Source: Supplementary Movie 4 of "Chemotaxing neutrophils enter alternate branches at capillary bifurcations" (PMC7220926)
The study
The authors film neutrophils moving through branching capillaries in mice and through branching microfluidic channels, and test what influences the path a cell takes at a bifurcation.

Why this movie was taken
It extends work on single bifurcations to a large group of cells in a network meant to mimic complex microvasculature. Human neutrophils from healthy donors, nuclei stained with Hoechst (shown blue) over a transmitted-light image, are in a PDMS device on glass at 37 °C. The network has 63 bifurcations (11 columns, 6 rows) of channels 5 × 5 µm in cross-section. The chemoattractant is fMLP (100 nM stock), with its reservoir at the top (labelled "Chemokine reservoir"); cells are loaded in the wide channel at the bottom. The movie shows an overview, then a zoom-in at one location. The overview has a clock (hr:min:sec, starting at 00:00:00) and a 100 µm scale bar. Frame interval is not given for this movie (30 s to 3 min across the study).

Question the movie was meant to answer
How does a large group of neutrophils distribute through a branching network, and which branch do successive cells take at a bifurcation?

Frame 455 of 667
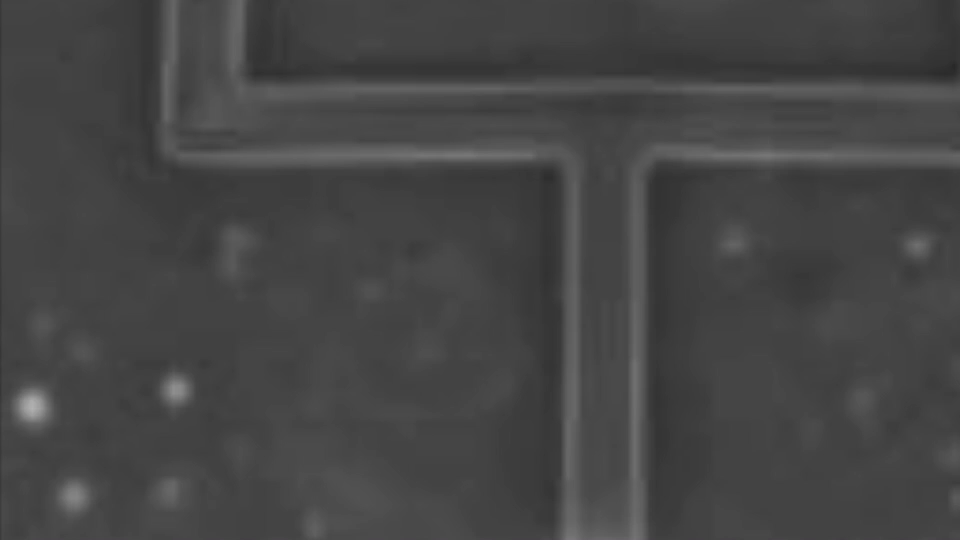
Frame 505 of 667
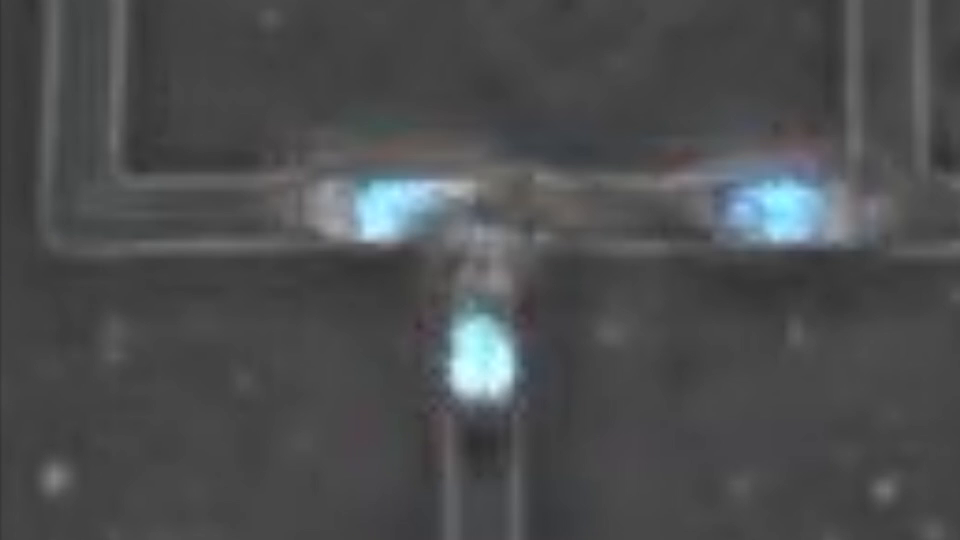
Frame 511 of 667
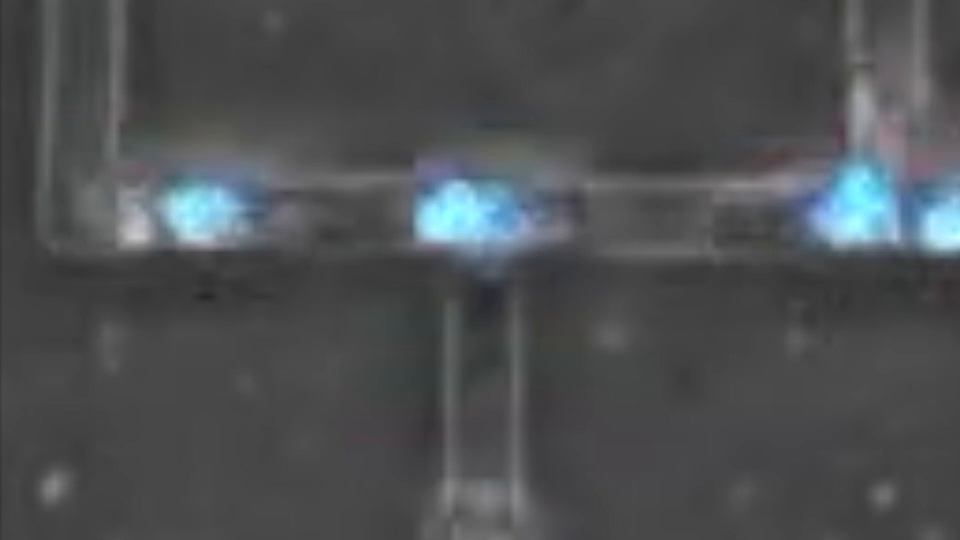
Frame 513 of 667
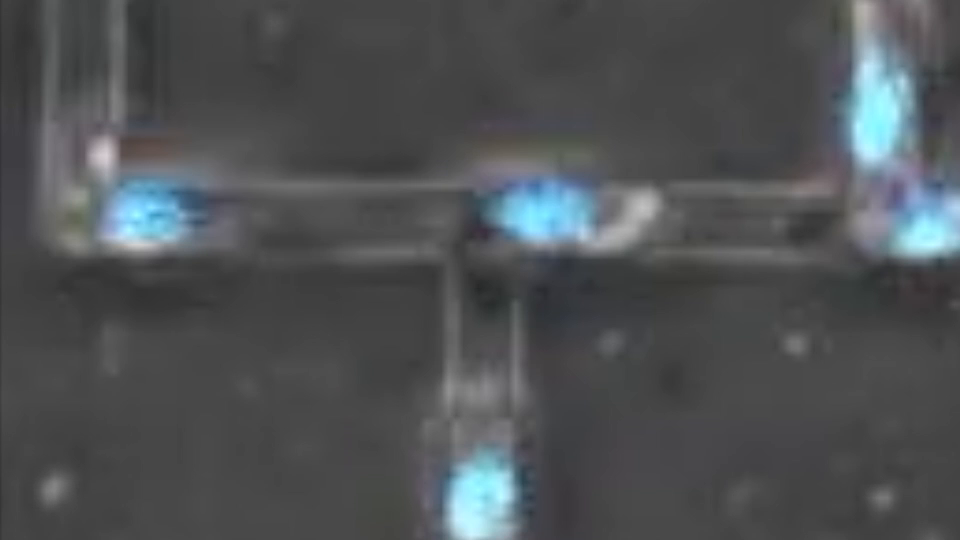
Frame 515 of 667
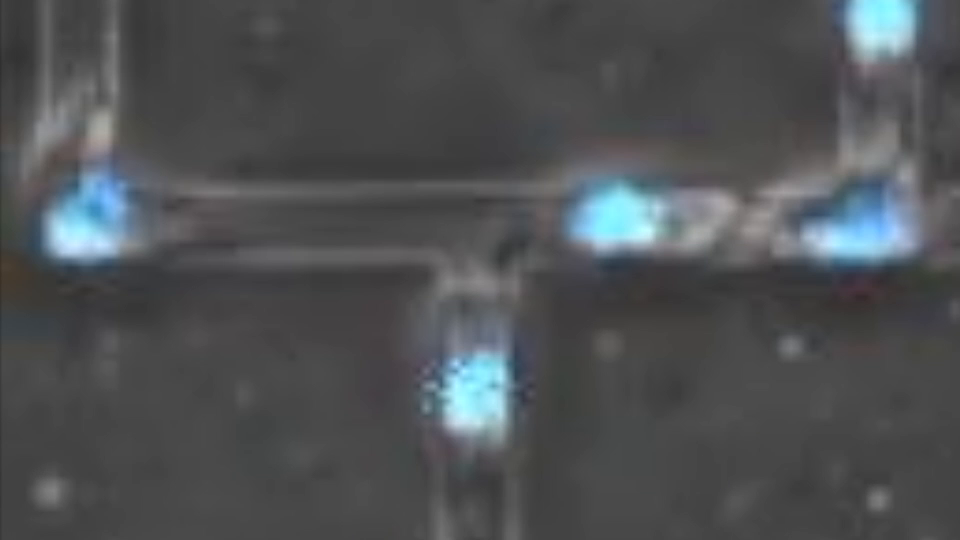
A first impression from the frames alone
Alternation depends on a recent predecessor and may fade with time. Seen: six cells in close succession turn outer, inner, outer, inner, outer, inner. The seventh arrives alone after about 10 min and repeats inner. After about 15 min a pair goes outer then inner. All six close followers oppose their predecessor (about 1 in 64 by chance), whereas isolated arrivals split one and one. Inference: the bias could be a short-lived trace left by the last cell, such as obstruction, resistance or local fMLP depletion, and its decay time could be measured. Two isolated arrivals at one selected fork cannot establish this, and other first-tier forks show repeats.

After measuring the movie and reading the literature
Neutrophils tend to avoid currently occupied routes
In one movie of a maze of tiny channels, neutrophils usually turned away from the branch entered by a cell up to about two minutes earlier (59 of 75), and also from a branch occupied by a cell from a neighbouring fork (73 of 101), but not from branches such neighbours had occupied a few minutes before.

What could not be settled comes first. In the 2-5 min window, a predecessor still on the route and one that had left it did not differ significantly (42/64 vs 9/18 opposing). At <=2 min almost every predecessor is still in the arm (71/75). A fork's own predecessors therefore cannot tell a live obstruction from a very brief trace. Gradients and pressure were not recorded, so the cause is inferred.

The reader's observation is correct. The close view is the lower-left fork of the overview, and its cells turn L, R, L, R, L, R, then R after 10 min, L after 15.5 min and R a minute later. The paper prints the first six turns as Fig. 8b. It is the longest alternating run among 63 forks, so I scored all of them: 375 turns, 312 successive pairs.

Interval matters. Followers opposed the predecessor in 59/75 cases within 2 min, 51/82 at 2-5 min, and at chance beyond (37/79, 39/76). The contrast survives permutation of turns within each fork. The data cannot choose between an exponential decay and a step near 2-2.5 min.

A different test bears on the mechanism: cells from neighbouring forks that sit on one of a fork's two routes without ever passing that fork. Followers turned away from them in 73/101 cases, above half in all six tiers. Permutation within forks gives 0.56 and never reached that value. The effect is clear in exit channels (59/85) but not significant by permutation in arms alone (27/41). It is missing when the fork's own predecessor came within 2 min (12/23), where that cell seems to dominate. Routes that neighbours occupied 2-4 min earlier but are empty or balanced now show nothing (24/56, 32/68, 25/55), and cells off the route show nothing (61/122, 77/142, 79/163). So a lingering trace is unlikely for neighbours, and live occupancy is the best account. A counterexample is that own predecessors still in the arm after more than 2 min gave only 17/31.

The paper already reports the core: contact and distant followers alternate and individuals do not (Fig. 3d and Supplementary Fig. 3), with weakened gradients behind a cell (Fig. 6). I found no interval curve or neighbour test there or in searches. The addition is modest: one movie, probably one donor, cut-offs chosen after looking, and an effect that the published mechanism predicts. Movie 3 repeats the alternation but has no isolated arrivals.

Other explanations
1. Short-lived trace left by the last cell: about 20%, mostly for a trace of <=2 min. For: the dominance of recent predecessors; 31/46 opposing at 3-5 min after the fork with the predecessor out of the arm; no matched-interval difference. Against: neighbours repel without having passed the fork, and recently vacated routes show nothing (24/56, 32/68, 25/55). 71 of the 75 predecessors at <=2 min were still in the arm, so a very brief trace cannot be tested in this movie.
2. Contact or squeezing only: about 8%. For: strongest at <=2 min. Against: neighbours round a corner are avoided (59/85).
3. Chance, selection or fixed fork bias: about 4% for the pooled effects; within-fork permutations exclude it for interval, neighbour route and exit, not for neighbour arm alone (p = 0.11). The displayed fork is selected.
4. Tracking error: about 3%. The automatic order matches the close view; at fork (0,7) one cell merged with a close partner was missed.
A cell's own turns show weak persistence (126/296 alternate, p = 0.012); allowing for it leaves the neighbour term (z -4.4).

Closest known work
Nearest, opened: PMC7220926 itself: same alternation, its loss for individual cells, and the gradient and resistance mechanisms. Left as new: the interval curve over 312 pairs and the avoidance of cells from neighbouring forks (73/101), both in the network. PMC5789854 (opened, keyword passages only): neutrophils in mazes, convergent to fMLF; the passages read do not describe predecessor-dependent turns. PMC4794234 (abstract in search only): self-generated gradients by attractant breakdown, no forks. Searches 25, 26, 33, 34 and 37 found no paper with either measurement; this reaches only titles and abstracts of the open part of PMC.

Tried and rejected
A greedy tracker missed one turn at the test fork and was replaced by a flow tracker. One script failed on an index error. Memory of the turn before last: 17/31, no evidence. A time-shift control that counted later visitors of the same fork as neighbours gave a false effect at +4 min (0.65); excluding them gave 0.53. Separating occupancy from time by own predecessors at matched interval failed (42/64 vs 9/18, p = 0.28). Neighbours in the arm alone did not pass permutation (p = 0.11). The low 10-15 min bin (16/47) was not pursued: one bin of ten. Regions and the 2-min cut were chosen after seeing the data, so the p values are optimistic. Fourteen random neighbour events were displayed with their scored turns; the sample includes turns for and against.

